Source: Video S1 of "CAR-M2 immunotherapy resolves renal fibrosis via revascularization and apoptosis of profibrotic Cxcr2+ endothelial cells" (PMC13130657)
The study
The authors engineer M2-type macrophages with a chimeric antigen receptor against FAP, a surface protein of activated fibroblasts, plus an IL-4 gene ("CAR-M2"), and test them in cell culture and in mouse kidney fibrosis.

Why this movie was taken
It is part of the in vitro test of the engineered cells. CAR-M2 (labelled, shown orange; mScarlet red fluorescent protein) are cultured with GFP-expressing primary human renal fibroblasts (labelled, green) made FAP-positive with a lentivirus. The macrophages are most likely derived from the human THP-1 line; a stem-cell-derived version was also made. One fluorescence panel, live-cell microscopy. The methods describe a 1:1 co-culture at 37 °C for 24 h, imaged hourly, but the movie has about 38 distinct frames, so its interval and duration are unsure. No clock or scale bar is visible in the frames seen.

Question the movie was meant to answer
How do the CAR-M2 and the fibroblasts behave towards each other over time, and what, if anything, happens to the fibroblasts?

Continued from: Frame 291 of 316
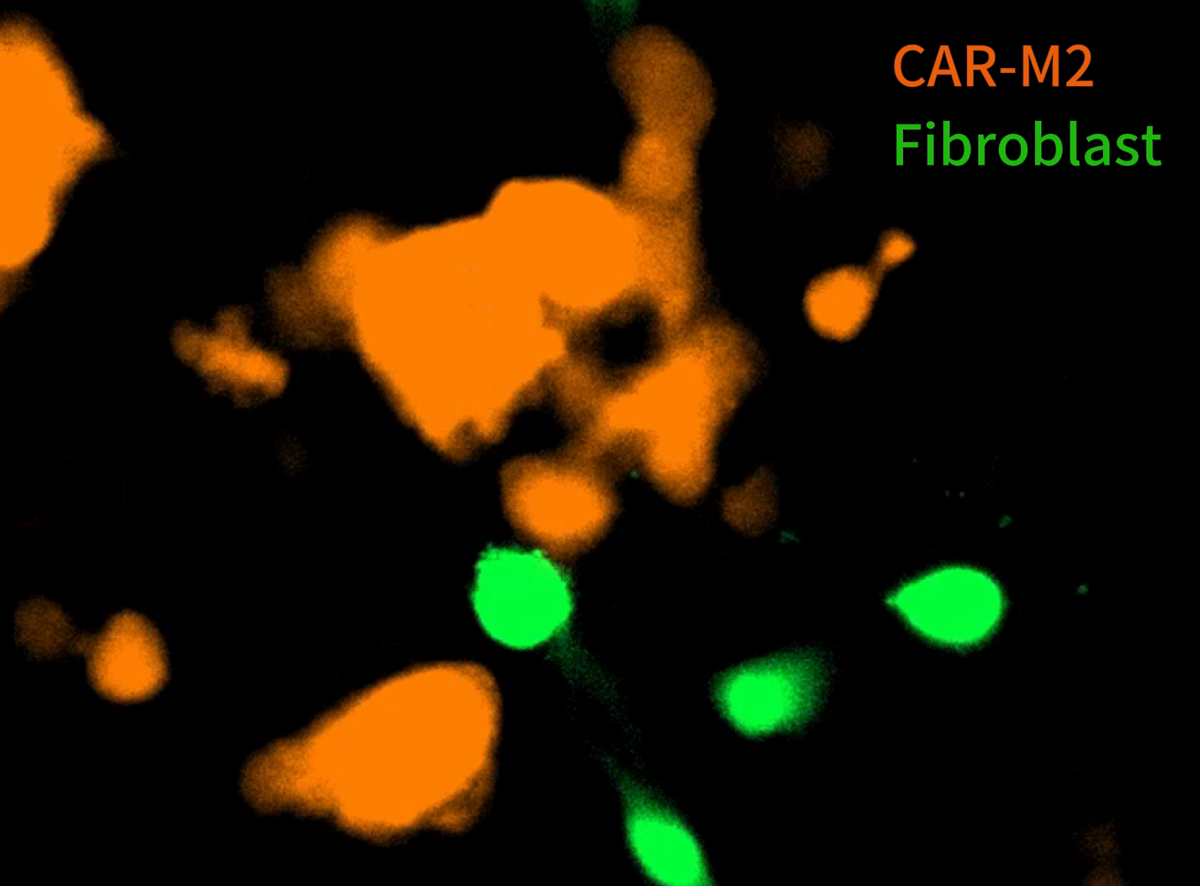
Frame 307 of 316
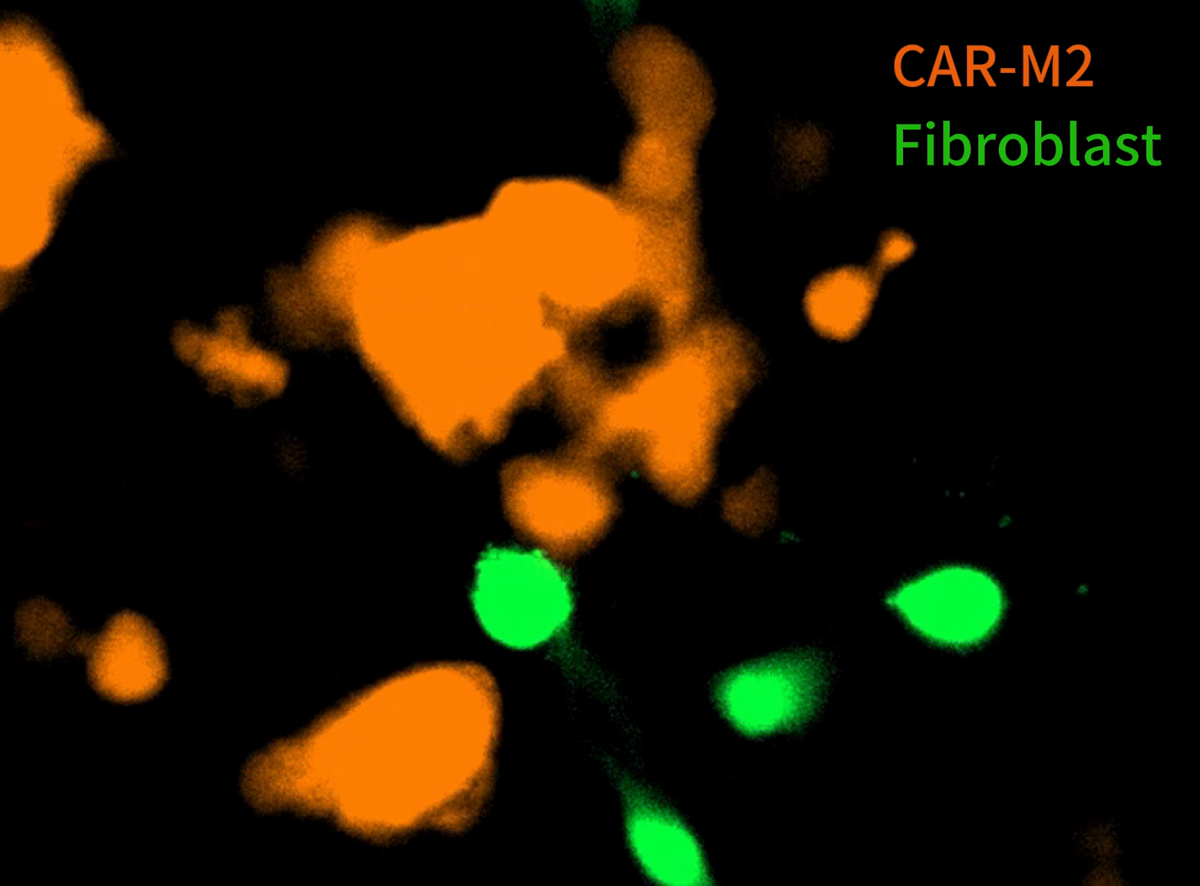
Neither the macrophages nor the fibroblasts visibly changed: the massed cluster, the rounded macrophage touching the spherical fibroblast and the GFP grains along that border all match down to the grain of their dim edges, so one recorded image is again being held. The stillness does not show that FAP binding has stabilised this contact, or that the fibroblast is resisting uptake.

The case for engulfment still rests on GFP that overlapped the cluster, became granular and then disappeared, without the intermediate steps; a fibroblast breaking up on or under the macrophages would leave the same record. The remaining fibroblasts differ in state: one is spherical and one teardrop-shaped yet bright, so they have lost their spread form but probably still retain cytosolic protein, while one stays spindle-shaped. The small oval fibroblast between them, never enclosed, has kept nearly the same place through many images. Rounding alone is therefore not proof of death, and nearness to the cluster alone has not led to uptake.

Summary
CAR-M2 macrophages touch, release and crowd around FAP-bearing fibroblasts. FAP-CAR macrophages elsewhere show raised phagocytosis of FAP-positive cells (PMC13229182), while IL-4 sustains the M2 state. No clock is visible, so times are frame numbers; only ten images were recorded, each held for 25 frames, so intermediate steps are missing.

At frame 66 the fibroblasts were mostly tapered and the macrophages already clustered. Early contacts were brief: an arm touching the long fibroblast (116) had withdrawn by 141. By 191 several fibroblasts had contracted or lost processes, and one rounded body half overlapped a macrophage. At 216 a rounded GFP body lay almost wholly within the cluster's outline but was joined by a strand to the compact fibroblast outside. At 241 granular GFP lay elsewhere in the cluster, and by 266 it was gone, as was most loose GFP debris outside.

Displayed GFP area fell to about half between 66 and 291. Four fibroblasts remained clear in view: a sphere touching a macrophage, a teardrop, a small oval and a spindle.

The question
Partly answered. The macrophages repeatedly contact and release fibroblasts, and the fibroblasts round up, fragment and become fewer. Engulfment is possible but not shown. The sequence of overlap (191), a body within the outline (216), granules (241) and none (266) fits uptake and phagosomal quenching. It also fits a fibroblast lying above or below the macrophages and breaking up: no phagocytic cup was seen, the 216 body was still connected outside, and the stages cannot be tied to one cell. Masking by mScarlet is not a good explanation for the missing GFP, because the labels add in the merged image.

The paper's companion movie of the same co-culture, wider and more finely sampled, gives reason for caution. There a rounded GFP body fully overlaps a macrophage, emerges intact, then turns granular and breaks up beside the cluster; other fibroblasts bleb and fragment clear of any macrophage. Its GFP area falls by about 86% while mScarlet area rises about 1.6-fold, so fibroblast loss is strong even where engulfment is not its visible route. Neither movie includes control macrophages or FAP-negative fibroblasts, so neither shows that the receptor caused these events.

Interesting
1. Fibroblasts round up and fragment without being enclosed (191–307). This could mean contact-triggered or secreted toxicity, loss of adhesion, or culture stress. I am confident of the rounding, not of its cause. Separating the cells with a porous membrane, using FAP-negative fibroblasts and fibroblast-only cultures, and adding live caspase and membrane-integrity dyes would distinguish these.

2. Macrophages form a persistent but changeable cluster. IL-4 induces fusion of other macrophages, and the fused cells take up larger targets (PMC4675895), so the engineered IL-4 might contribute, and grouped cells might share prey. Clustering is clear; fusion and cooperation are guesses. Mixing macrophages of two colours with nuclear labels, with or without IL-4, would test this.

3. The spherical fibroblast stays bright and unenclosed through 307, with GFP grains mainly on its macrophage-facing side. This might be nibbling, blebbing or stuck debris, and suggests that contact alone need not cause rapid uptake. My confidence is low. Faster three-dimensional imaging with a fibroblast membrane label and an acid-resistant reporter would test it, and would also show whether the GFP bodies at 216 and 241 were inside macrophages or merely stacked with them.

